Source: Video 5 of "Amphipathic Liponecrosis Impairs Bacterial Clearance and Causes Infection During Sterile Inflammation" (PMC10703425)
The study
The authors ask how fatty acids not bound to their carrier protein, albumin, act on immune cells during acute pancreatitis, using patient samples, rodents and cultured macrophages.

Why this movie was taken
It is a live-imaging test of ATP levels in J774A.1 cells (mouse macrophage line) transfected with the FRET-based ATeam sensor. High YFP fluorescence (yellow) is associated with high ATP; increasing CFP fluorescence (cyan) corresponds to reduced ATP. Linoleic acid with a fluorescent coumarin tracer (LA-Coumarin, white) is added after a 1 min baseline; the text gives 150 µM for this experiment. Albumin with an Alexa 647 tracer (purple) is stated to be added after 4 min of recording. Labels 'LA-Coumarin' and 'Alb' mark the additions. The grey cell image appears to be transmitted light (not stated). Single panel; images every 30 s; printed clock 00:00 to 08:30, read as min:s. Many frames in the file are repeats. Scale bar 10 µm.

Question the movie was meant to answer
Do the sensor's YFP and CFP signals, and the LA-Coumarin signal, change after linoleic acid and then albumin are added, and if so when and where in the cells?

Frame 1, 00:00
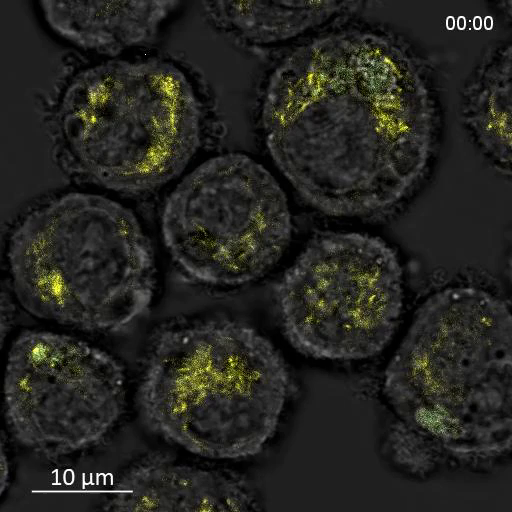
These J774A.1 macrophages are in their resting, energised state before any fatty acid arrives: sensor emission is mostly YFP in nearly every cell, which reports high ATP. ATeam joins CFP and YFP through an ATP-binding bacterial ATP synthase subunit. Binding folds the sensor so that CFP passes its energy to YFP, and losing ATP returns emission to CFP. The sensor signal lies in granular clumps and arcs curving around the nuclei, leaving the nuclei and cell periphery largely dark. That suggests a mitochondrial pool, probably from a targeted sensor, though the targeting is not stated.

A few cells, including the large one in the close-up, also hold a compact patch with more CFP beside their YFP-rich regions. Local ATP may be lower there, but sensor held in acidic lysosomes, where YFP is quenched, or autofluorescence could look the same. These patches precede treatment, so linoleic acid cannot have caused them.

The cells are rounded with ruffled margins, and their outlines are intact. In other work, unbound long-chain fatty acids cross membranes quickly and can uncouple or inhibit mitochondria, while albumin binds them. The experiment asks whether linoleic acid lowers ATP, and whether albumin then limits or reverses its effect.

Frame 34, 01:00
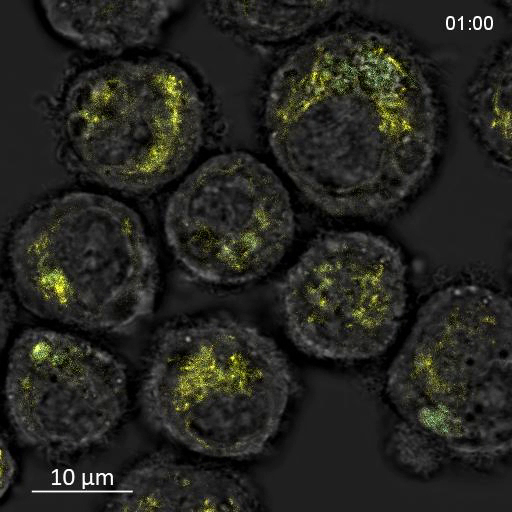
The macrophages hold their ATP steady through the baseline minute: YFP emission still dominates the perinuclear sensor pool in nearly every cell, with the arcs and clumps in almost the same places. No LA-Coumarin signal or label has appeared, so this is still the untreated state. ATP production is evidently keeping pace with use, and a minute of imaging alone does not collapse the FRET signal.

The exceptions are small and local. The bright clump beside the nucleus in one cell, and part of the pool in its small neighbour, gain some CFP by the end of the minute, while YFP-rich sensor persists alongside. Mitochondria or sensor-holding lysosomes probably moved slightly through the focal plane, though a small local fall in ATP is possible. The patches with more CFP seen at the start persist. This sets the background: an effect of linoleic acid would have to be a broader CFP rise with YFP loss, spreading through the formerly YFP-rich pool.

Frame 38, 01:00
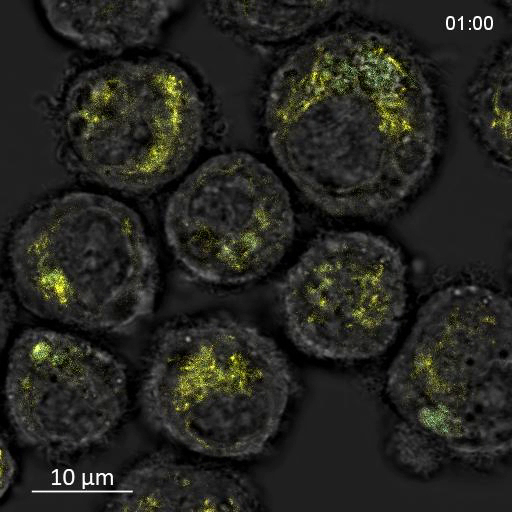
The macrophages show no new response here: the clock is still at 01:00 and this is the same exposure repeated, so no biological time has passed. It adds no independent evidence that ATP is stable. The perinuclear sensor remains mostly YFP-rich, the few patches with more CFP are unchanged, and neither LA-Coumarin signal nor its label has appeared. The cells are therefore still in their untreated, high-ATP state at the end of the baseline, and any effect of linoleic acid has to be judged from later time points.

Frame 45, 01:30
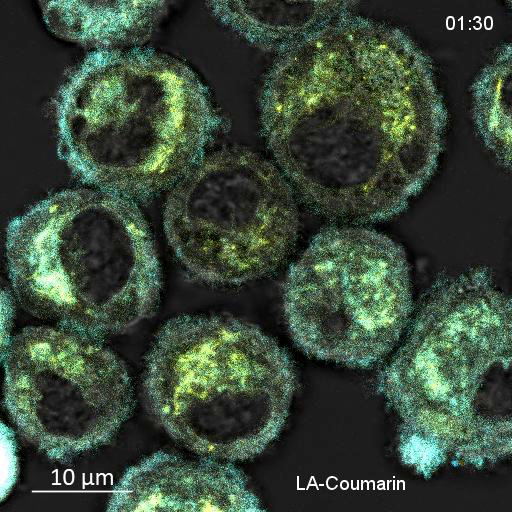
Linoleic acid has reached the macrophages and entered them within 30 s of the last baseline image. Signal in the CFP range, mixed with a paler LA-Coumarin component, now fills the cytoplasm and ruffled margins of nearly every cell but spares the nuclei, as expected for a lipid partitioning into membranes. Uptake is uneven: the central cell gains little, while a cell at the left edge already saturates the display, with no sign here of why it takes up more.

This image does not show ATP falling. CFP-range signal rises within the formerly YFP-rich perinuclear pools, but the YFP-range signal rises with it in most of them, whereas loss of FRET should lower YFP as CFP gains. Both ranges also rise together in ruffles that held no visible sensor and in a knob about 4-5 µm wide on the right-hand cell that was already there before treatment. Coumarin emission therefore probably reaches both sensor channels, and a modest ATP fall could be hidden beneath it.

In the largest cell, YFP-rich strands now look more punctate, possibly from mitochondria fragmenting or shifting focus. Cell outlines remain largely intact.

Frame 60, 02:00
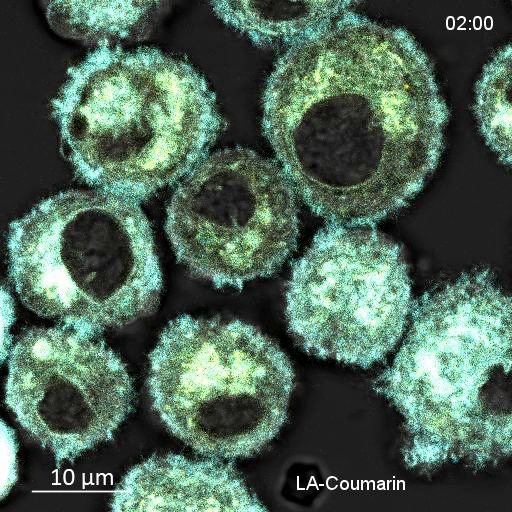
Linoleic acid keeps loading into the macrophages and is now reaching deep into their internal membranes. The paler LA-Coumarin component and CFP-range signal strengthen in nearly every cell, most in the two right-hand neighbours, whose YFP-rich pools turn almost white. A thin rim appears around the largest cell's nucleus, suggesting entry into the nuclear envelope and ER, while nuclear interiors stay dark. The central cell still lags but its perinuclear pool is now gaining signal.

ATP may be falling in these pools, but the sensor does not show it yet. CFP-range signal grows where YFP dominated, yet in the less saturated pools, such as those of the central and largest cells, YFP-range signal remains above its resting level. Accumulating tracer explains that joint rise better than loss of FRET, which should trade one for the other.

Cell margins look spikier, perhaps from membrane or cortical actin changes, though tracer now outlines ruffles that were already present and focus has shifted: one right-hand cell's nucleus has left the plane. The largest cell's puncta have given way to more diffuse strands, which weakens the earlier suggestion of mitochondrial fragmentation.

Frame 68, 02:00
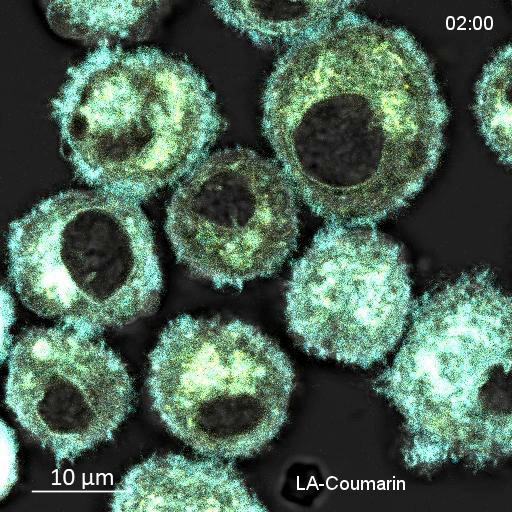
The macrophages have had no further time to respond: the clock still reads 02:00 and this is the same exposure, so the unchanged signals do not mean that linoleic acid uptake or any ATP decline has paused.

The held image does extend one earlier point. The left-hand cell with the large, fully visible nucleus also has a thin, continuous rim of signal around that nucleus, so the rim is not peculiar to the largest cell. This fits linoleic acid, or its tracer, partitioning into the nuclear envelope and connected ER, although cytoplasm pressed against the nucleus could look similar. The short bright streak within the nuclear outline may be a fold of the envelope. The nuclear interiors otherwise stay dark, so these cells' nuclei still exclude most of the signal. Albumin has not yet been added.

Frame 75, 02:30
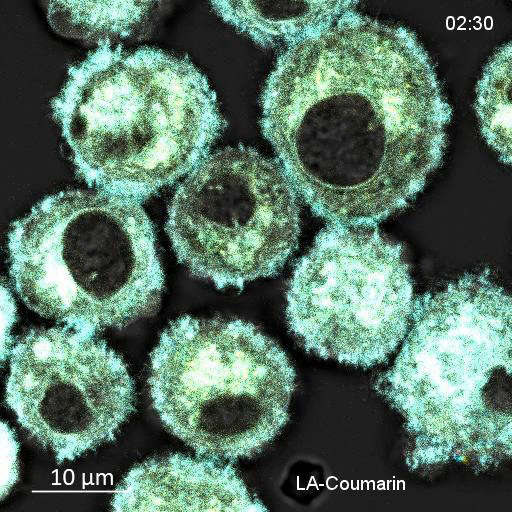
The macrophages continue to accumulate linoleic acid without reaching a plateau, though loading is slowing: the brightness gained in this half minute is about half that gained in the one before. The slow central cell shows the same deceleration while it is still largely below display saturation, so part of the slowing is real, as expected when the cells approach exchange with a limited supply outside. The central cell's perinuclear pool and lower margin do gain signal, so it is lagging rather than resistant. The right-hand cell is the most heavily loaded, with much of its interior close to white.

Whether ATP is still declining cannot be read here. The upper-left cell's YFP-rich arc pales and the largest cell's strands stand out less, but these pools become brighter and whiter rather than clearly losing YFP. A FRET shift alone should trade YFP for CFP, so tracer accumulating over the sensor probably contributes heavily, and YFP-rich areas persist in the lower-middle cell.

The nuclear rims persist around dark nuclei, and cell outlines remain intact without obvious swelling, so most cells still appear structurally whole after about 90 s of exposure.

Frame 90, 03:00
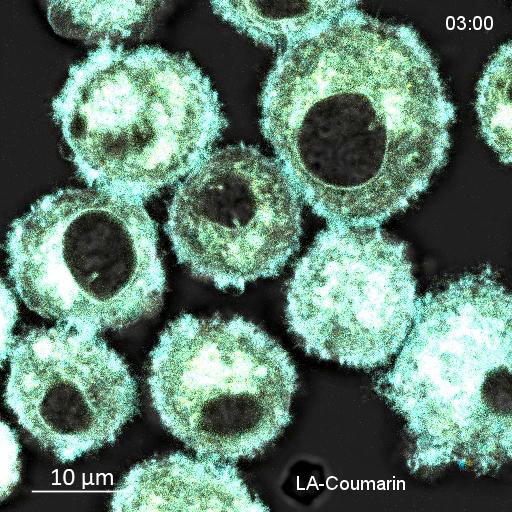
The macrophages are still taking up linoleic acid two minutes after the baseline ended, and the organelle-rich region around the nucleus is now loading strongly even in cells that had held their YFP longest. The lower-middle cell's pool, YFP-rich until now, turns largely white, as does the patch beside the largest cell's nucleus. The central cell brightens too but remains the least loaded.

This fits fatty acid collecting where ER and mitochondrial membranes are densest. There it could lower ATP: fatty acids act as weak uncouplers by carrying protons across the inner membrane (PMC10531397), unbound linoleic acid depolarises endothelial mitochondria (PMC9045865), and in a sister recording of this macrophage line the potential dye JC-1 shifts toward its depolarised form within one to two minutes of linoleic acid. Activating it to acyl-CoA would also consume ATP. In this movie, however, the pools lose their YFP-rich look by gaining total brightness, some to display saturation, so the whitening is not itself evidence of ATP loss.

The nuclear rims are sharper around interiors that stay dark, supporting tracer entry into the nuclear envelope. Some outlines look marginally wider, but brighter ruffles could explain this, so swelling is not established.

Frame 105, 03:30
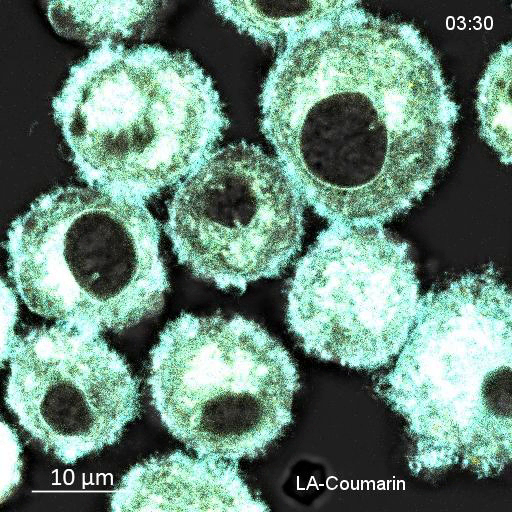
The macrophages are still accumulating linoleic acid 2.5 min after baseline, more slowly than at first. LA-Coumarin and CFP-range signal rise further, and the white perinuclear regions enlarge in the upper-left and right-hand cells. In the largest cell, the patch beside the nucleus whitens and the surrounding cytoplasm becomes more evenly filled, consistent with tracer spreading through ER and other internal membranes.

The central cell is the best place to look for ATP loss because it carries the least tracer, and it does not show a clear one. Its pool shifts toward CFP while YFP-range signal stays above its resting level, although its brightest parts are beginning to saturate. The cell's own margin and the sensor-poor margin of the largest cell gain CFP-range signal alongside tracer in the same way. The shift is therefore what coumarin entering the CFP channel would produce. ATP may be lower now, but nothing here separates that from tracer.

The nuclear interiors stay dark inside their rims, so there is no sign of the nuclear barrier failing. The outlines move slightly along with the nuclei, which points to drift and gives no support for swelling. Albumin has not yet been added.

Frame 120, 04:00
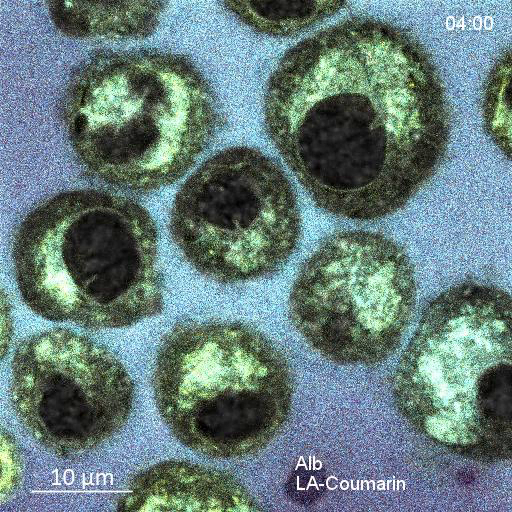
Albumin has reached the macrophages and is stripping linoleic acid off them within one 30 s interval. Its Alexa 647 signal fills the medium, while LA-Coumarin and CFP-range signal collapse at the margins and in the peripheral cytoplasm, and the nuclear rims fade. Signal in the coumarin/CFP range now lies outside, strongest between crowded cells and weak in the open medium farther off, as expected if albumin binds fatty acid leaving them; albumin capturing tracer already in the medium could add to it. Much of the load was therefore exchangeable, neither esterified nor trapped.

Perinuclear sensor pools re-emerge from the whitening. YFP is clear again in the lower-middle cell, but the pools keep more CFP than at baseline, especially in the right-hand cell. ATP may be only partly restored, or residual tracer may remain; the rapid clearing confirms that tracer caused much of the earlier cell-wide CFP rise.

The cell surfaces change at the same time: the ruffled fringe gives way to smooth outlines, and the right-hand cell's knob, present since before treatment, is gone. Lost tracer alone cannot explain this, since transmitted light showed ruffles before any tracer arrived and albumin now outlines the cells directly. Ruffles may have collapsed or been retracted, or the addition may have swept them off; the nuclei keep the same profiles, so a focus shift is unlikely. Cells exclude albumin, so their membranes still hold back protein.

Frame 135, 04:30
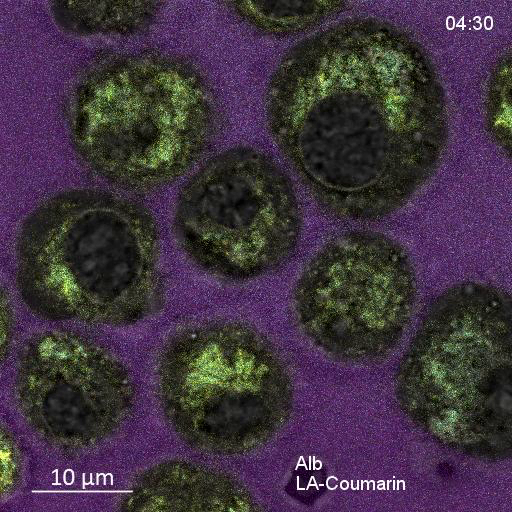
The macrophages have now lost most of the LA-Coumarin that linoleic acid loading left in them, and the medium has largely cleared too. The coumarin/CFP-range signal around the cells is nearly gone within 30 s, leaving a mostly even Alexa 647 albumin signal. Albumin-bound fatty acid has probably mixed away into the bath.

With the overlap reduced, the sensor is easier to read. YFP-range signal in the perinuclear pools stands at roughly three quarters of its resting level or more, and close to it in several cells, so it again dominates in the lower-middle, left-hand and upper-left cells. This is consistent with ATP being restored or never having fallen far. CFP-range signal still exceeds its resting level in nearly every pool, most visibly in the right-hand cell and in patches of the largest and lower-left cells. Lower ATP or residual tracer could each cause that excess, and some patches with more CFP were seen before treatment. Residual tracer may also add to the YFP range, and focus has shifted in the upper-left cell, so the degree of recovery is uncertain. The cells still exclude albumin, and faint nuclear rims remain.

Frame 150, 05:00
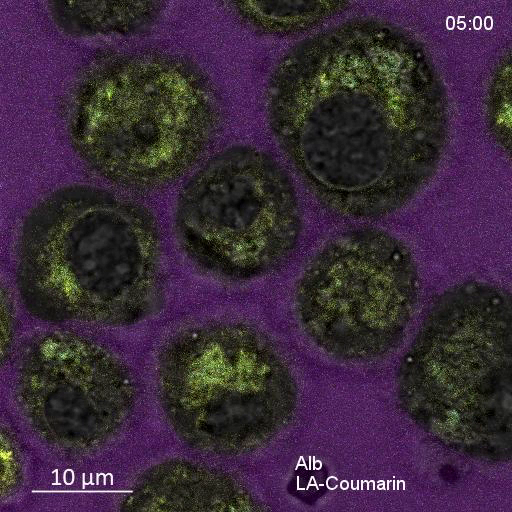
The macrophages are still clearing linoleic acid tracer, but now slowly: most left within the first 30 s to one minute of albumin, and this interval removes a smaller remainder. CFP-range excess falls by about half or more in the perinuclear pools, and the right-hand cell, the slowest to clear, loses most of its diffuse CFP-range signal and keeps a small patch. YFP does not rise in exchange but falls somewhat too, so tracer leaving, perhaps with some focus change, explains this better than ATP recovery.

What remains in most perinuclear pools is YFP-dominated, arguing against a deep, lasting ATP loss. The largest and lower-left cells keep local CFP-rich patches; the largest had one before treatment. The accompanying dimming still prevents measuring the recovery.

Small refractile granules stand out near several margins. They could be lipid droplets storing fatty acid, but some were faintly visible before, so sharper focus is likelier. Nuclear rims persist faintly, and the cells still exclude albumin.

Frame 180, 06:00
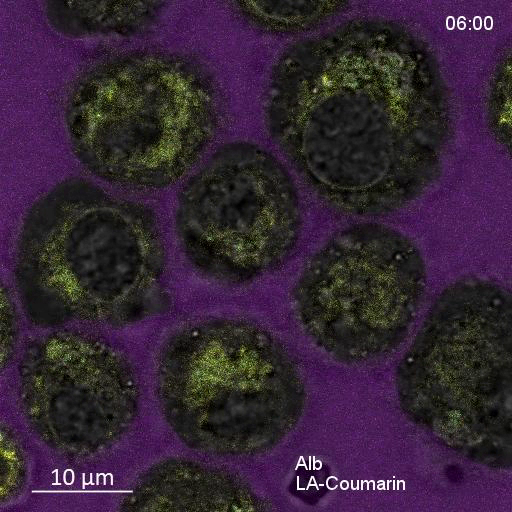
The macrophages have largely finished shedding exchangeable linoleic acid, and their sensor now reports a mostly high-ATP state two minutes after albumin appeared. CFP-range signal in most pools is back near its resting level. The lower-left cell's CFP-rich patch fades and becomes more YFP-like, mostly in the last 30 s, while the right-hand cell loses much of its remaining diffuse CFP-range signal. Neither gains YFP brightness, so residual tracer leaving explains this at least as well as ATP recovery. The largest cell keeps its CFP-rich patch, which was there before treatment and so need not mark lasting damage.

The cell surfaces change late in the interval: the left-hand cell pushes out a lobe at its lower margin, and the largest cell's edge becomes more scalloped. In the last 30 s the lower-middle cell's outline widens by about 9% and its right-hand neighbour's by about 7%, against only 1-3% in the largest and central cells, so a few cells are beginning to spread rather than all swelling together. Actin-driven protrusion, which needs ATP, is one possibility; blebbing is another, and a focus shift may add to it, since the upper-left nucleus also comes into view. Albumin remains excluded, including from the lobe.

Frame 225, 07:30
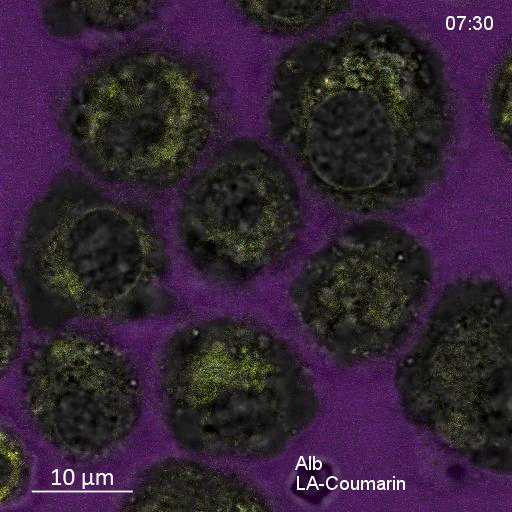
The macrophages now change mainly at their surfaces, while their remaining sensor still reports mostly high ATP. The lower-middle cell carries a smooth lobe that is clear by 06:30 and enlarges through 07:30, and its outline grows by about 7% over the interval. Its right-hand neighbour grows by a similar amount and becomes angular, with clear margins, and the left-hand cell keeps its lobe while its outline barely changes. These areas lack visible granules and sensor, as expected where cytoplasm, but not organelles, fills a bleb or broad actin-driven protrusion. Persistence for about a minute without retraction does not settle which. It could be recovering motility or delayed cortical injury. Albumin stays out of the lobes, so the membrane still holds back protein.

CFP-rich patches in the right-hand and largest cells fade, suggesting that residual tracer contributed to them. YFP-range signal in most pools falls by roughly 15-30% without a compensating CFP rise, so this is not the pattern of ATP loss. Photobleaching at the resting rate is not enough either, because the pools held steady through the baseline minute; focus, sensor moving out of plane as the cells spread, or quenching of YFP by a more acidic interior are possible. Ring-like profiles above the largest cell's nucleus are clearer; they may be vesicles, though refocusing could have revealed them.

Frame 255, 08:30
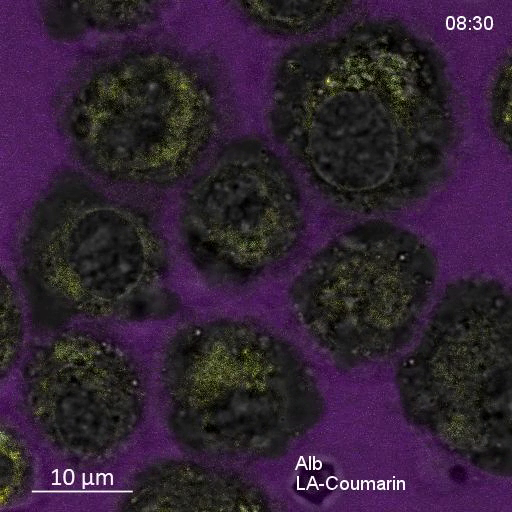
The macrophages end the recording with YFP-dominated sensor, an intact barrier to albumin, and surfaces that are still slowly reshaping. The lower-middle cell and its right-hand neighbour widen by only 2-3% over this last minute, the left-hand cell's lobe holds, and none retracts. In other cells, blebs usually inflate within 10-30 s and then retract over 1-2 min (PMC4632591), so this slow, lasting growth leans toward actin-driven spreading, although stalled blebs on a weakened cortex remain possible.

The central cell's small CFP-rich patch becomes more YFP-like, and the largest cell's patch keeps fading. No pool shows a sustained CFP rise, so there is no sign of delayed ATP collapse. Overall, linoleic acid entered within 30 s, and albumin quickly removed most of it as YFP-rich pools reappeared. That is compatible with a reversible ATP fall, but tracer overlap hides whether one occurred, and dimming leaves YFP-range signal at roughly a third to two thirds of its resting level in most pools with no matching CFP rise. Faint nuclear rims could be retained lipid tracer or edge contrast.

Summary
These J774A.1 macrophages take up linoleic acid quickly and release most of it once albumin is present. Until 01:00 their perinuclear, probably mitochondrial, ATeam pools emit mostly YFP, reporting high ATP. By 01:30 LA-Coumarin and CFP-range signal fills the ruffled margins and cytoplasm, and until 03:30 it builds up, at a slowing rate, in internal membranes and around nuclei, whose interiors stay dark. In other work unbound linoleic acid depolarises endothelial mitochondria and albumin reverses this (PMC9045865), and a sister JC-1 recording of these macrophages shows a similar change, so an ATP fall is plausible here, but this movie does not isolate one.

At 04:00 albumin surrounds the cells without entering them, and much of the tracer has left, lingering between crowded cells before it disperses. This fits albumin drawing free fatty acid out of the membranes. In the same 30 s the ruffled margins become smooth. By 05:00 most pools are YFP-dominated again, with more CFP in a few patches that fade by 08:30, and YFP-range signal then dims steadily without a CFP rise. From about 06:00 several cells extend smooth lobes that persist to the end, while the plasma membrane still keeps albumin out.

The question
Partly answered. LA-Coumarin clearly enters nearly every cell by 01:30, strengthens to 03:30, and falls sharply at 04:00 with albumin. CFP-range signal rises and falls with it, throughout the cytoplasm and margins as well as in the sensor pools, and is near its resting level in most pools by 06:00. The pools look less YFP-dominated from 02:00 to 03:30, but because other signal is added: in the less saturated pools YFP-range signal rises at 01:30 and does not fall clearly below its resting level before albumin. YFP dominance returns by 04:30 to 05:00.

This is compatible with a reversible ATP fall but does not show one. Loss of FRET should trade YFP for CFP, whereas both ranges rise together, including at margins with no visible sensor, as expected if coumarin reaches both channels. Even the lightly loaded central cell shifts no differently from those margins. Later dimming leaves recovery unmeasured.

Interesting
1. Cell surfaces reorganise after albumin. Ruffles seen before treatment, and a knob on the right-hand cell, are gone at 04:00; then smooth lobes without visible granules or sensor form (06:00 to 08:30), widening the lower-middle cell and its right-hand neighbour by nearly a fifth while the largest and central cells barely change. In a sister oleic acid recording the margins stay spiky after albumin. I am confident of the changes, but unsure of the cause: ruffle collapse or mechanical loss on addition, then actin-driven spreading or stalled blebs. Live F-actin and membrane markers, actin or myosin inhibitors, and albumin-only controls would test this.

2. Neighbouring cells load unequally: the central cell lags while the right-hand cells fill strongly. Membrane area, transport or fatty acid activation could differ, though focal plane contributes. I am moderately sure. Z-stacks of tracer per cell, with CD36 or acyl-CoA synthetase inhibition, would help.

3. Whether ATP falls at all is hidden by the tracer. Repeating the exposure with unlabelled linoleic acid, and with tracer in cells lacking sensor, would separate FRET from coumarin. A sensor mutant that cannot bind ATP would also test whether the later YFP dimming reflects pH, bleaching or focus. I am confident that overlap is large, and unsure how much ATP change lies beneath it.

